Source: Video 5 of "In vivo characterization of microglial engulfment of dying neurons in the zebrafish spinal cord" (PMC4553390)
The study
The authors use a 405 nm laser to injure single spinal neurons in living, anaesthetised, agarose-embedded zebrafish larvae (2-5 days post fertilization) and film neurons and microglia by time-lapse confocal microscopy.

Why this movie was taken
It is the plain confocal recording of one experiment in which the soma of a single spinal motor neuron (green) was targeted with the UV laser; a separate movie shows a 3D-rendered version. Green is GFP in spinal neurons and red is mCherry in microglia. The lines are probably islet1:GFP and mpeg1:mCherry, but the caption does not name them. The mpeg1 line labels microglia mosaically, so some are unlabelled. Single panel, 5 min per frame, about 3.5 h in total. Z-stacks were usually collapsed to maximum intensity projections. No clock or scale bar is visible in the two frames checked; the position of the targeted neuron and the exact ablation time relative to the first frame are not given.

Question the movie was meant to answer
How, if at all, do the labelled microglia change in position, shape and behaviour over time after one spinal neuron is ablated?

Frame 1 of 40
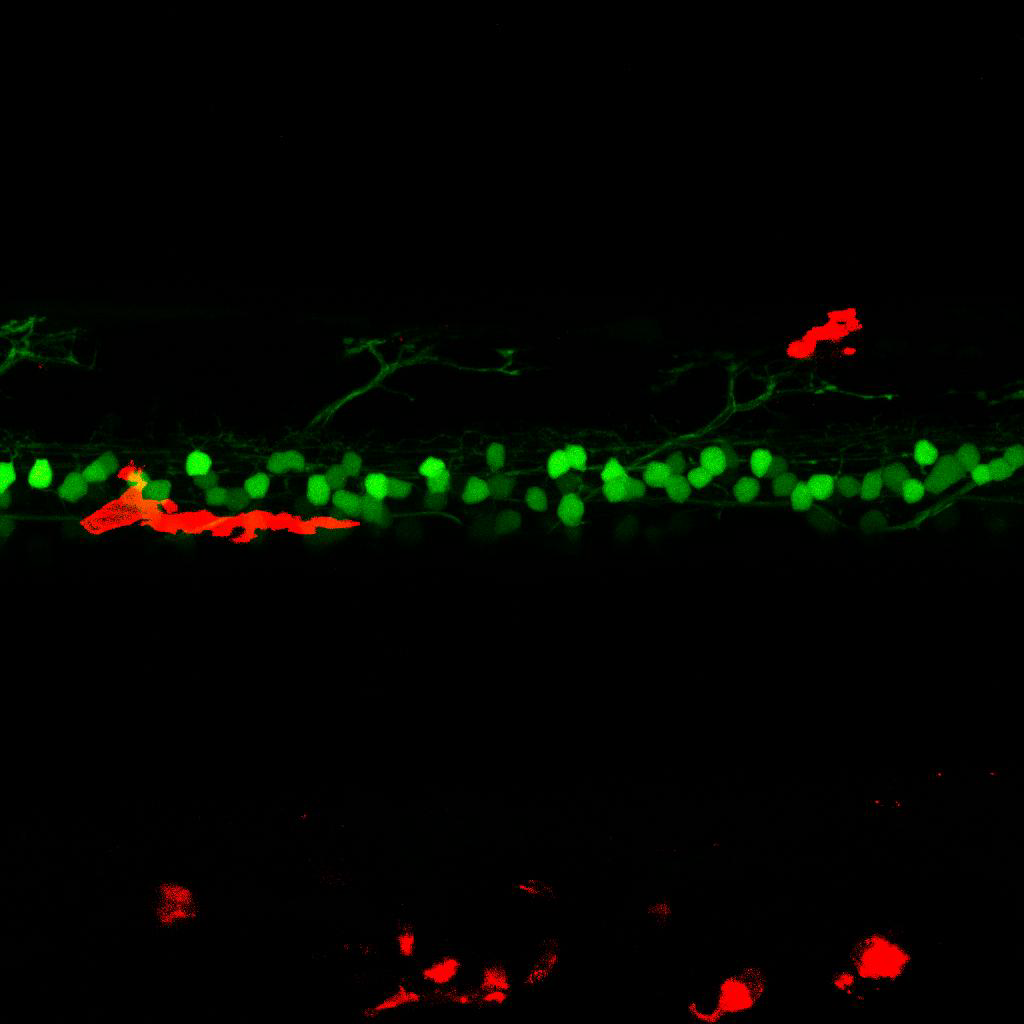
The spinal cord keeps resident phagocytes, the microglia, among its neurons; from other work, they survey with motile processes, sense molecules released by damaged cells (ATP is a leading candidate), and engulf corpses. Killing a single motor neuron with the laser tests whether one dying soma is enough to recruit them.

GFP fills a row of rounded motor neuron somata in the ventral cord, and axon bundles climb from the row and branch dorsally, probably over the muscle they innervate. The dark band beneath is probably the notochord. The mCherry cells ventral to it are likely peripheral macrophages, since mpeg1 marks macrophages as well as microglia, so they should not be counted as cord residents.

The best candidate microglia is already at the neurons: it stretches along the ventral edge of the soma row, with a broad body at one end, a long tapering extension, and a short arm reaching up between somata. The mixed signal on that arm may be engulfed GFP or simply overlap in the projection. Another labelled cell, more compact and lobed, lies dorsally near the axon arbors, inside or outside the cord.

No soma is evidently fragmenting, so I cannot tell whether the laser has fired. The elongated shape may be surveillance or an early response.

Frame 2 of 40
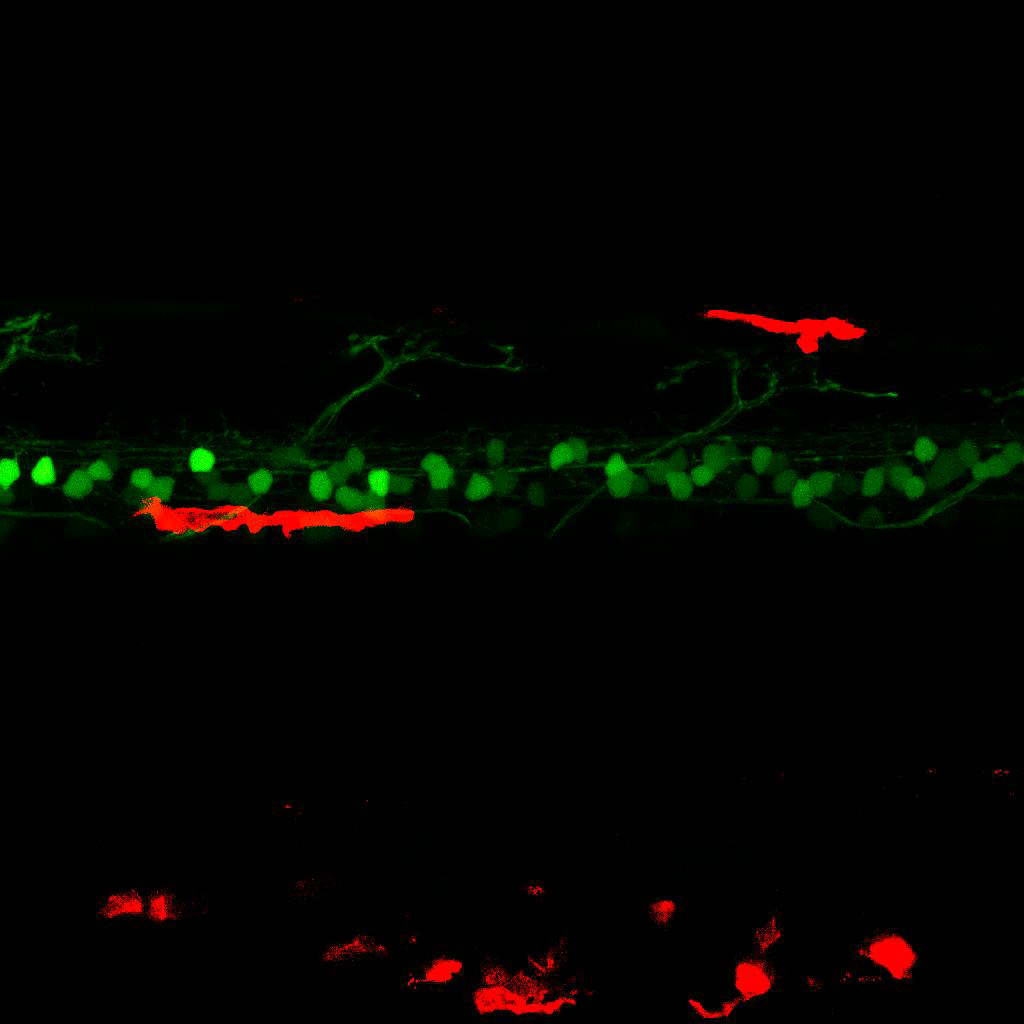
The microglia under the motor neurons is now crawling along the cord. Over about 5 min both its leading tip and its rear advance by roughly two neuronal soma widths, so the whole cell is moving rather than just extending a process. It has also withdrawn the arm between the somata, exposing an intact GFP soma there, so the mixed signal I noted earlier was probably overlap, not engulfed neuron.

Ahead of it, a bright soma at the ventral edge of the row has lost nearly all its GFP, making it the best candidate for the ablated neuron. A focal shift also dims many neighbours and brings an axon into view, but those somata keep a third or more of their signal, whereas this one falls to below a tenth. The laser therefore probably fired between these two frames. In a companion ablation from the same study, the targeted soma likewise vanishes between the first two frames without visible debris, as expected if the membrane ruptures and cytoplasmic GFP leaks out.

The dorsal mCherry cell flattens and sends a long process along the body axis toward the same region. A shared damage cue is possible, but peripheral macrophages also change shape, so ordinary motility could explain it.

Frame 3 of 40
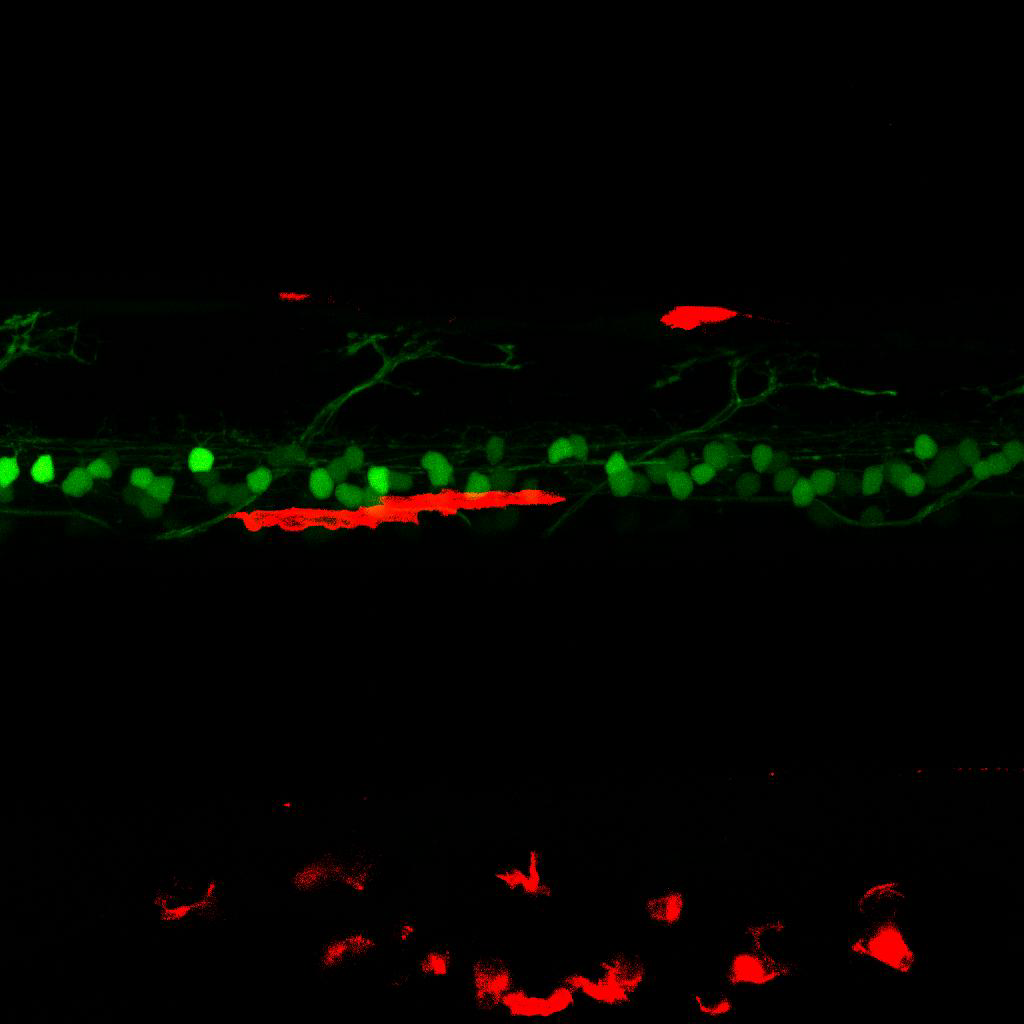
The microglia beneath the motor neurons is speeding up and keeping its heading, as expected for directed migration. Its tip advances about six soma widths in 5 min and its rear about four, against roughly two before, so the front outpaces the rear and the cell stretches. The front also angles up against the somata, and its tip now reaches the place where the bright soma was lost, 10 min into the recording. Actin-driven protrusion at the front with contraction at the rear probably powers this.

The cell leaves intact GFP somata and an unbroken axon behind it, so it passes these neurons without eating them. Mixed signal where it overlaps somata is again no proof of uptake.

The dorsal cell's body has followed its earlier process, leaving a thin tail. It too travels toward this region along the body axis, but stays dorsal to the neurons, so it is weak evidence for a shared cue. I still see no neuronal debris.

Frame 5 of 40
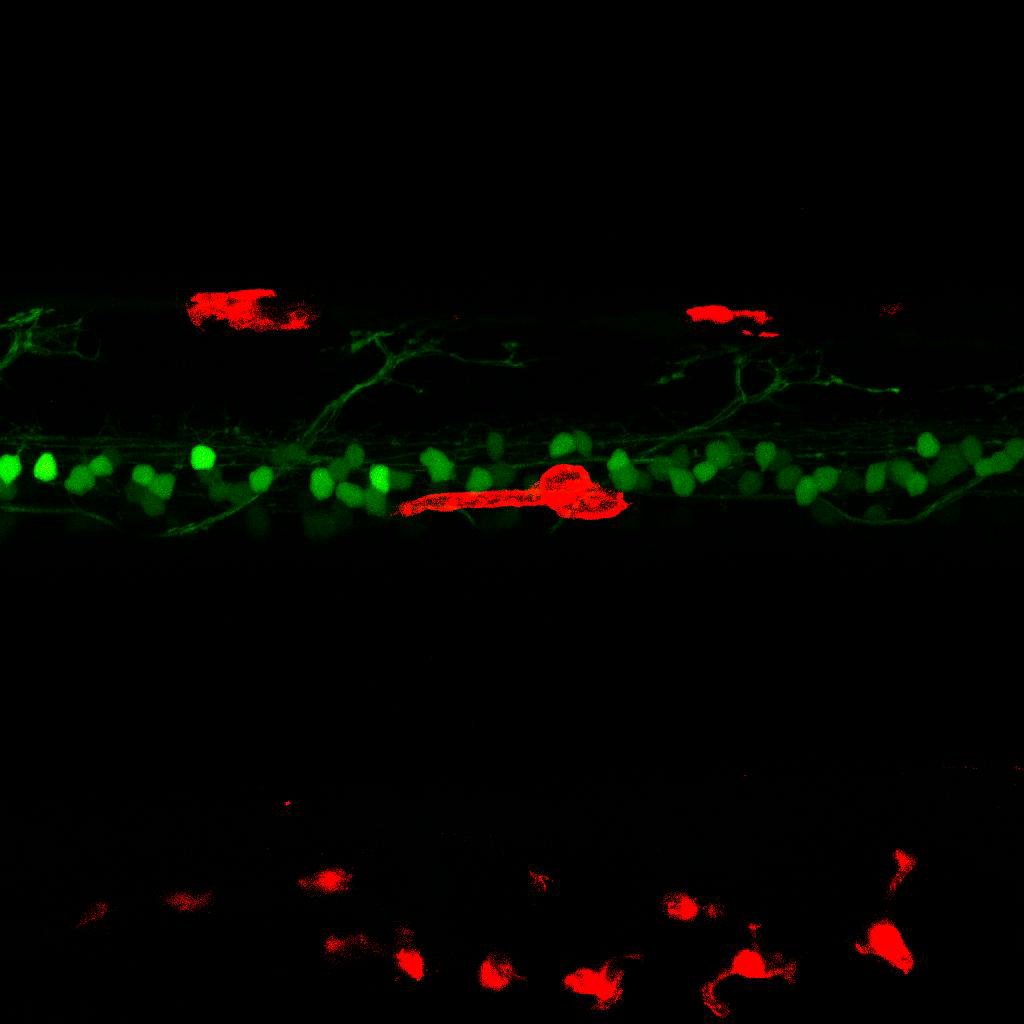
The microglia has stopped advancing and is gathering at one spot, which suggests it has reached its target. Its front runs about two and a half soma widths past the place where the soma was lost, then holds while the rear keeps moving up, so the long extension collapses forward. Cytoplasm flows into the front, which swells into two lobes over the candidate ablation site. Arrest there fits a local damage or "eat-me" signal better than continued patrol.

The upper lobe pushes up among the somata, rounded, about two soma widths across, with a bright rim and dimmer interior. The study's 3D rendering of this same moment shows it as a hollow, open-mouthed cup, which favours a phagocytic cup over a solid cell body, although a surface rendering can also open a thin wall. No GFP is clearly trapped inside, as expected if the soma had already lost its GFP before the microglia arrived. The somata it left behind remain intact.

The dorsal cell stalls and shifts back the way it came, so it is not converging on the site. Another mCherry cell appears dorsally, well away from the site, probably entering the imaged volume.

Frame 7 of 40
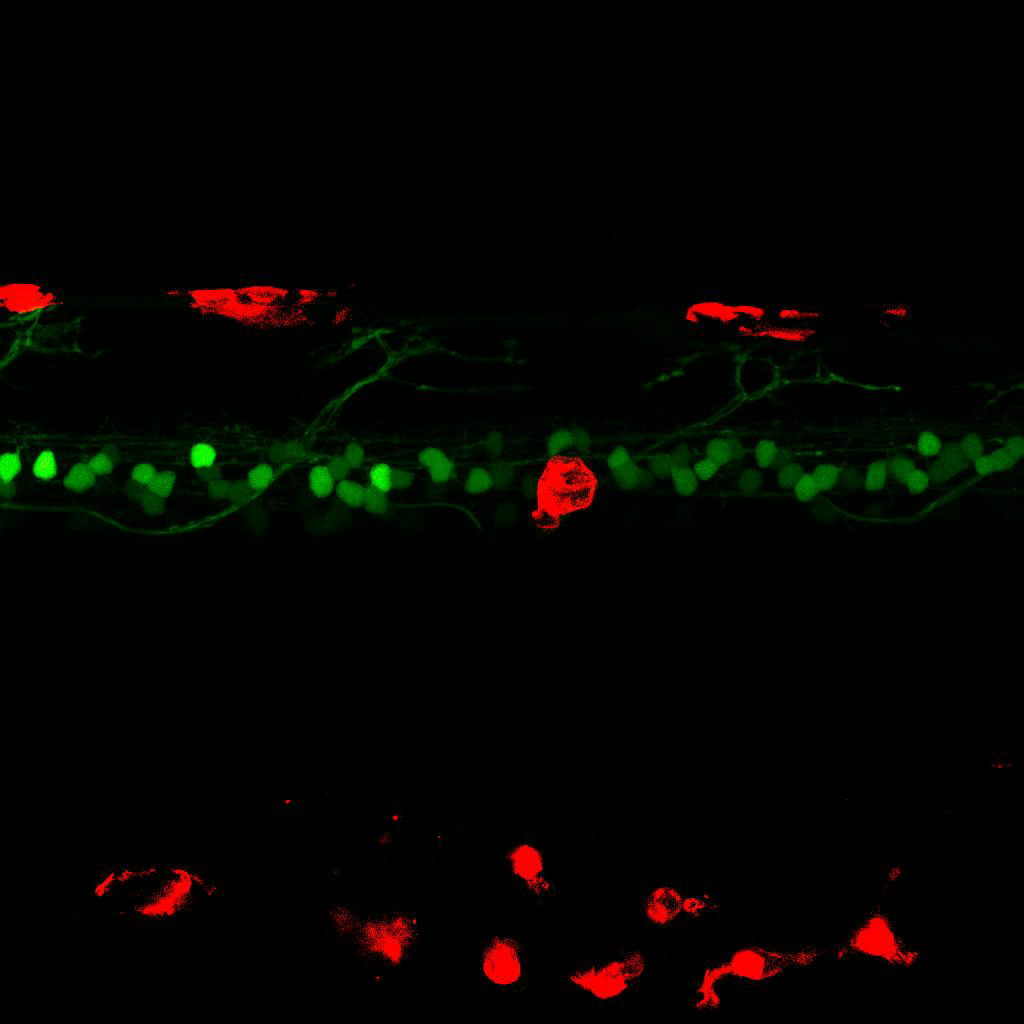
The microglia has finished arriving and switched from an elongated crawler to a compact, amoeboid cell, the shape phagocytes commonly take when engulfing or digesting. Its rear, about five soma widths behind, is drawn in mostly within the first 5 min, leaving a short spike that is then absorbed. The leading lower lobe also pulls back about one soma width, so the cell settles around the upper lobe and holds there, with only a small ventral knob left. Actomyosin contraction probably drives this collapse.

Its interior now shows large dim compartments divided by bright strands. These could be phagosomes or vacuoles excluding mCherry, which would fit corpse uptake, but I see no clear GFP cargo or debris. The withdrawn tail uncovers a continuous curved axon and intact somata, so its passage did no visible damage.

The dorsal cells reshape and another appears near a distant arbor, but none descends to the site, and the ventral macrophages remain beyond the notochord. Any recruitment therefore looks limited to this one labelled cell; unlabelled microglia could be missed.

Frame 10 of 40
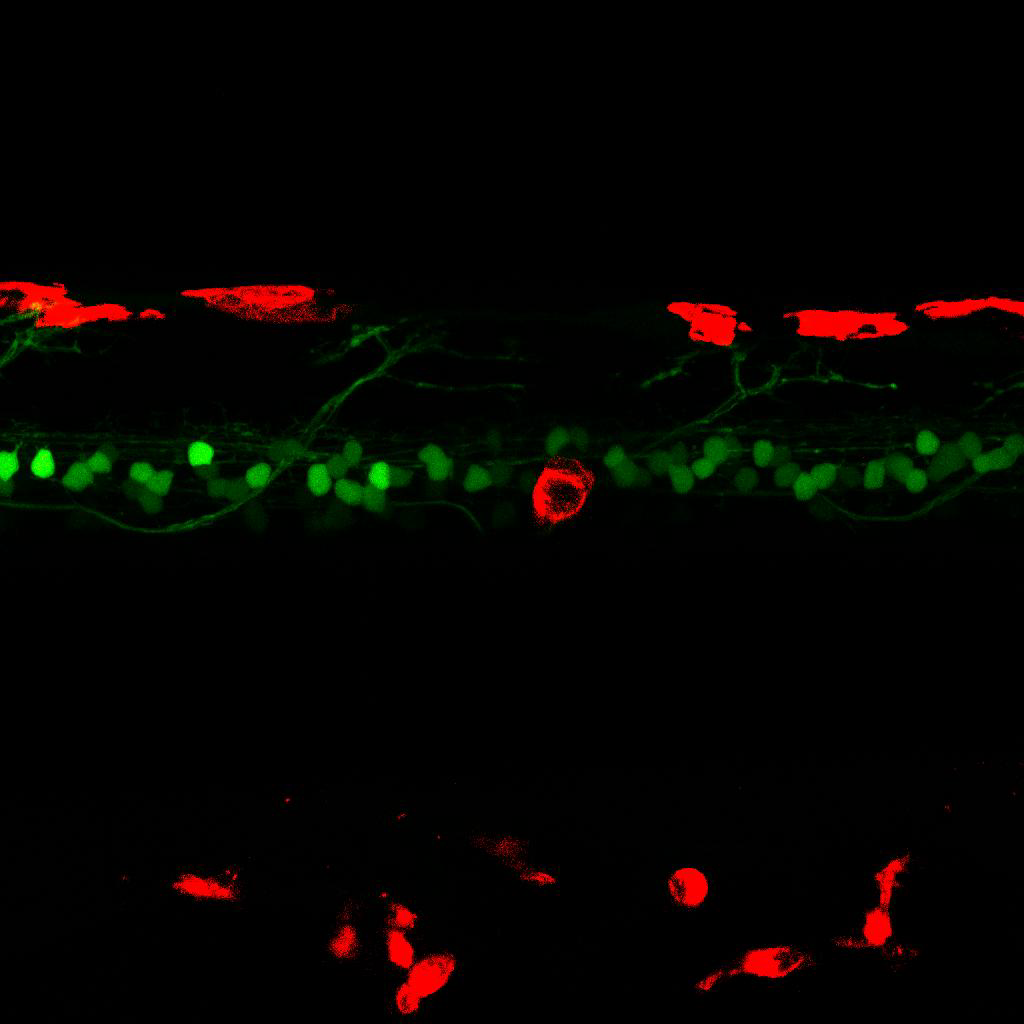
The microglia has stopped travelling and is reorganising its interior, as a phagocyte would while processing a meal. For 15 min it stays in the gap between motor neuron somata and draws in its ventral knob. Meanwhile the bright strands dividing its interior thin and shift, and by the end mCherry cytoplasm forms a thick rim around one large dim compartment, somewhat wider than a neuronal soma. Smaller phagosomes or vacuoles probably fused, or the strands moved out of the way. The study's 3D rendering of this stage shows a hollow bowl, which its caption calls phagosome-like, and the size would suit a swallowed soma.

No GFP is visible inside, but this does not argue against uptake: the candidate soma was already dark before the microglia arrived, and in a later study with the same laser method GFP-tagged cargo faded in microglial phagosomes within 4 min, probably through acidification [PMC6096729]. A fluid vacuole remains possible.

The neighbouring somata persist, so any engulfment is selective.

The dorsal mCherry cells spread along the body axis and another enters at the edge of the view, but none descends. The ventral macrophages keep crawling, rounding up and changing partners without crossing the notochord, so their motility looks like ordinary patrol, in contrast to the microglia's arrest.

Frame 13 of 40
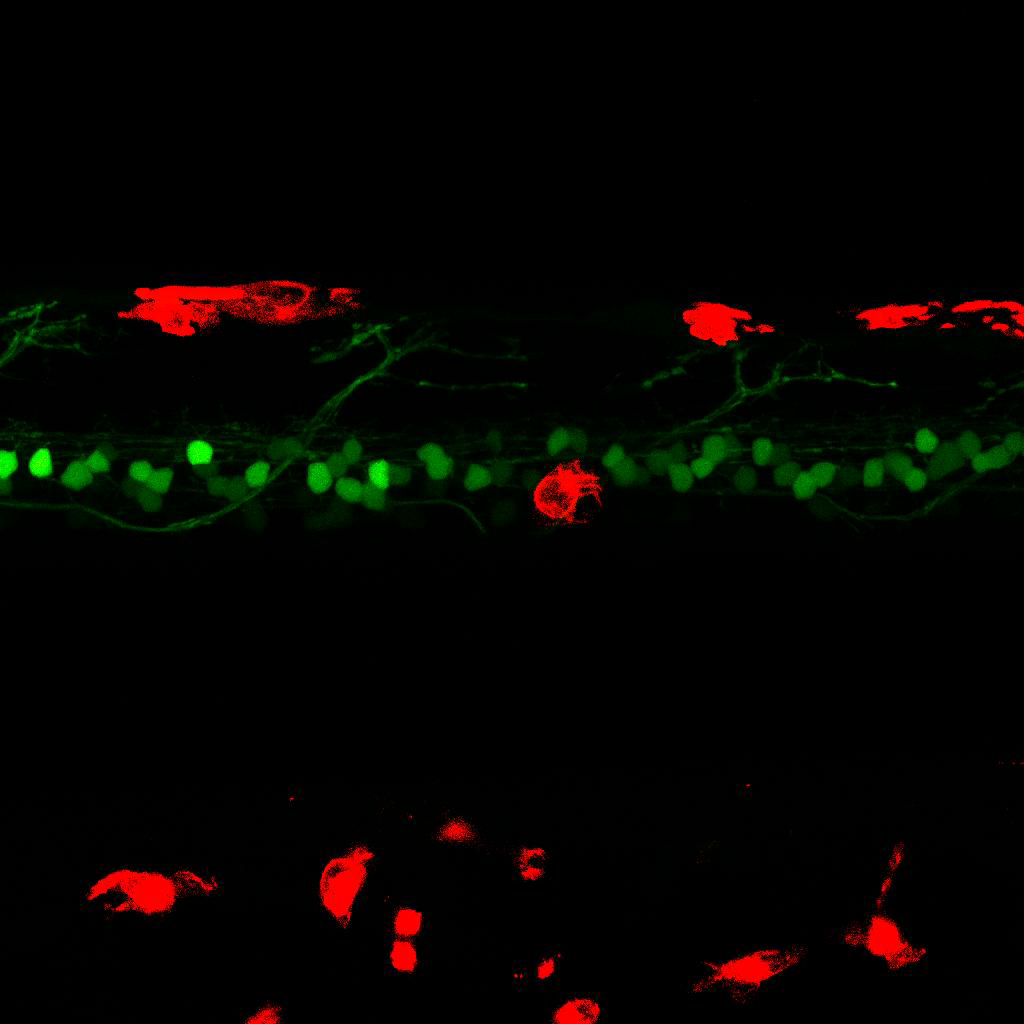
The microglia holds its place but starts probing its surroundings again, so its arrest is not quiescence. Within 5 min it puts out a thin, curled process on the side it came from. By 10 min this is gone, replaced by a fine loop reaching dorsally toward intact somata and a branch on the opposite side. By 15 min the loop has withdrawn and several short fingers, about one soma width long, fan out on the far side. Such rapid turnover suggests actin-driven sampling for remaining debris or damage cues, though it could also precede departure.

The body stays rounded around a dim compartment, now partly crossed by mCherry strands and less sharply defined. That could reflect a shrinking phagosome or simply rearranged cytoplasm; still no GFP cargo is clear. Neighbouring neurons remain intact, so contact does not visibly trigger engulfment.

Dorsally, one mCherry cell slides along the body axis until it overlaps another. The ventral macrophages keep reshaping and entering or leaving the imaged volume, but neither group reaches the site.

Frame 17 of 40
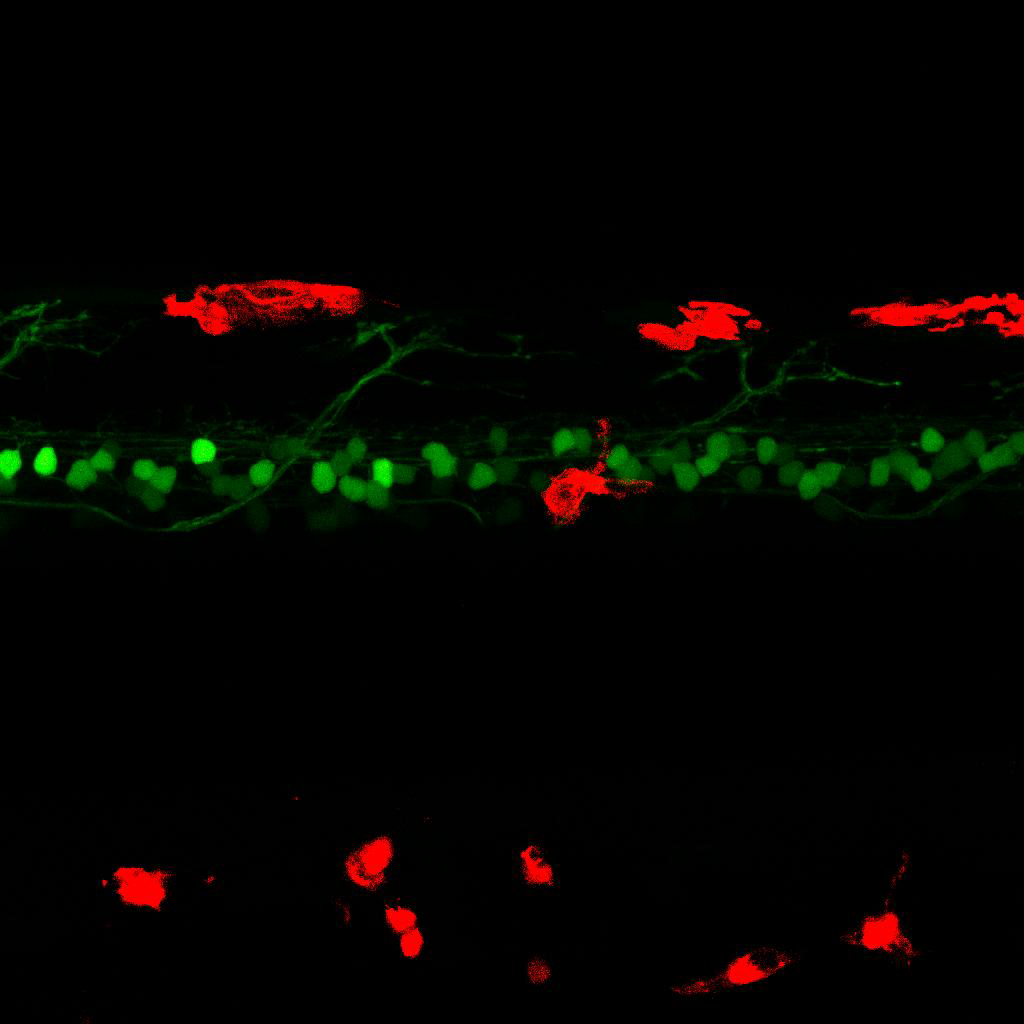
The microglia is repolarising: it replaces its scattered fingers with a few stable, longer arms while its body stays in the gap. Over the first 10 min the far-side fingers merge into one thick arm, and a thin process still trails on the side it came from. By 15 min that process is gone and the arm has pushed dorsally between somata. By 20 min it has forked, one branch reaching just above the row and the other running along the body axis, each about two soma widths long. Actin growth has probably become concentrated on one side, either to search more widely or in preparation for leaving.

The body is smaller and only a small dim centre remains. This would fit a phagosome shrinking during digestion, but cytoplasm flowing into the arms could do the same. Somata beside the arms keep their GFP, so contact still looks like sampling.

One dorsal mCherry cell extends a lobe along the body axis late on but does not descend. The ventral macrophages' brief collective fading is probably focal.

